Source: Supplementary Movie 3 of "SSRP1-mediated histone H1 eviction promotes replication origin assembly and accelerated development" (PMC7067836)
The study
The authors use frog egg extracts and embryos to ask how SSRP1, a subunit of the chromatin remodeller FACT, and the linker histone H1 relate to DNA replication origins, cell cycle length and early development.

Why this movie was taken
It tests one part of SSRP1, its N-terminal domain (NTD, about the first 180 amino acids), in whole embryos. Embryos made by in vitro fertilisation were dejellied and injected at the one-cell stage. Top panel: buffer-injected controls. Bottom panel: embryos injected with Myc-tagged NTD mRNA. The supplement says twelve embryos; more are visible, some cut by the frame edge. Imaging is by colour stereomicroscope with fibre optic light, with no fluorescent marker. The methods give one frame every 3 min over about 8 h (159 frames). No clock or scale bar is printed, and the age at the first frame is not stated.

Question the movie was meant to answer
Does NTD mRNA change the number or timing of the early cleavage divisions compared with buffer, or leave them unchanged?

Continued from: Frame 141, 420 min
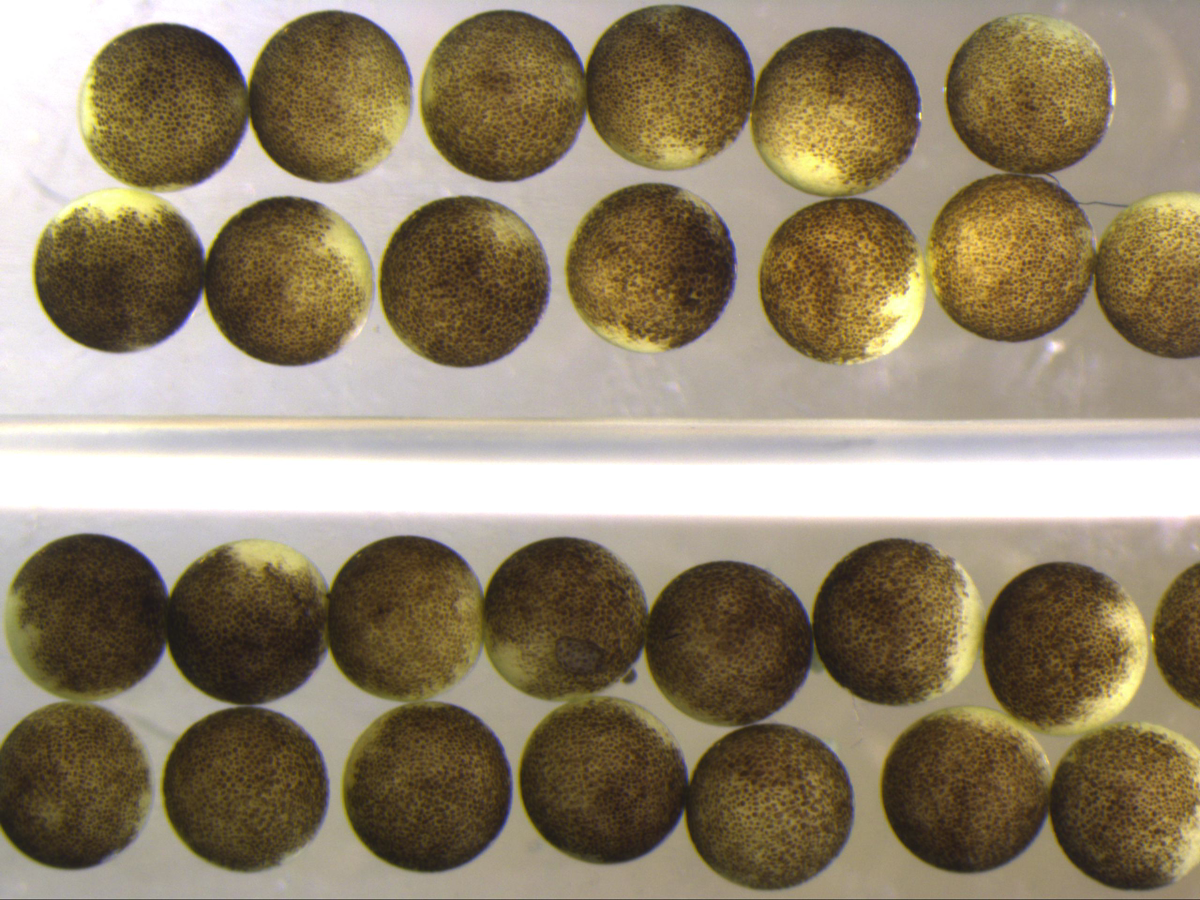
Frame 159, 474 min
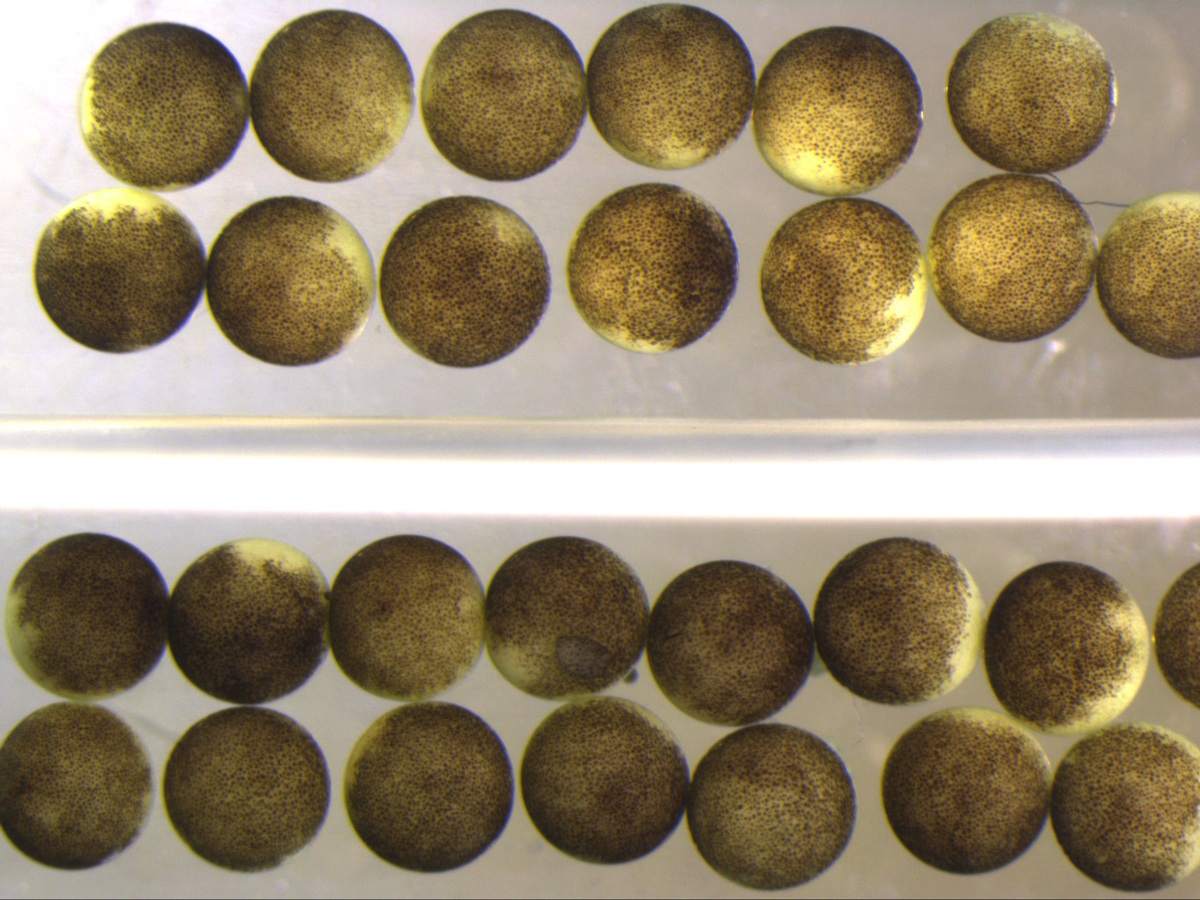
Both groups stay in the slow, asynchronous regime. Their animal cells become a little finer over these 54 min with no common step, and surface-cell density rises by about a third, less than one division per surface cell. The rate of visible surface change keeps falling throughout. This fits longer post-mid-blastula cycles, although inward divisions remain hidden. Controls keep small dark-capped cells among larger ones, and NTD caps end similar or slightly coarser, which darker lighting could exaggerate. The pigment border hardly shifts and no blastopore is visible, so gastrulation is not evident on the exposed surfaces. The grey patch in one NTD embryo spreads by roughly half its area and keeps a sharp edge, while the cap around it stays intact.

Across the movie, NTD embryos make the same sequence of divisions as controls. Between the fourth and twelfth cleavages the mean cycle is 32.4 min in controls and 32.8 min with NTD, with a lag of about 12 min at the fourth and about 15–17 min by the twelfth. Both then slow after the twelfth division. NTD mRNA therefore causes no block, skipped division or acceleration. A delay of about 1% per cycle cannot be told from a small difference between dishes or in phase. The movie does not show NTD protein levels, so this limits rather than excludes an effect on origins.

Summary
Frog embryos cleave without growth: maternal stores drive rapid rounds of replication and mitosis until the mid-blastula transition. Both groups begin at two cells. Controls divide in shared waves near 6, 37, 69, 101, 134, 166, 199, 231, 262, 295 and 327 min (second to twelfth cleavages), a cycle of about 32 min. NTD embryos follow the same geometry and pace, 10–12 min behind at first and about 15–17 min by the twelfth. The coarser NTD caps at 240 and 300 min and the matching caps at 360 min all follow from that phase difference. After the twelfth division both groups slow: the next interval is 36 min in controls and 37 min with NTD, and the fourteenth round is broad and scattered. In X. laevis this lengthening is attributed to titration of limiting replication factors, reinforced by Chk1-driven loss of Drf1 (PMC5505860). Surface cells then divide less than once in the last 54 min. No gastrulation is evident by 474 min.

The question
Answered for number and pace, within limits. NTD mRNA leaves the number and order of the readable cleavages unchanged, and does not accelerate them. The mean cycle between the fourth and twelfth cleavages is 32.4 min in controls (11 embryos, SD 0.5) and 32.8 min with NTD (13 embryos, SD 0.6). The lag is already present at the second cleavage, so it most simply reflects an earlier offset. Its drift of a few minutes over eight cycles is at the edge of detection and could be a dish difference. In the sister SSRP1 movie the same measurement resolves a lag that grows from about 4 to 10 min over seven cycles, so it would have seen a larger effect here. Both groups slow after the same division, giving no sign that NTD shifts the transition by a cycle. Surface views miss inward divisions, there is one dish per group, and NTD protein is not measured.

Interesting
Division waves stay shared within each cap through the twelfth round, each sweeping the cap in minutes, and only around the fourteenth do they spread widely. Loss of synchrony thus follows the first longer cycles. Confidence is high for the order, moderate for the spread, since small cells are hard to resolve. Labelled nuclei in the animal cap would test it.

One NTD embryo carries a small dark mark from the first frame. It becomes a round body by about 160–180 min, which divides in step with the embryo near 213, 246 and 279 min and whose grey daughters merge into a smooth patch that later spreads. The mark could be the injection wound, pinching off a poorly attached cell; the patch could be those cells dying or fusing, or fluid over healthy cells. The lineage is clear, the cause a guess. Membrane and cell-death labels would test it.

Animal cells in both groups end as small dark spots within paler surroundings at 474 min. New membrane may lack pigment, or granules may gather beneath each cell's apical centre. The pattern is clear but its cause uncertain. Surface-membrane labelling with high-resolution pigment imaging would separate these.

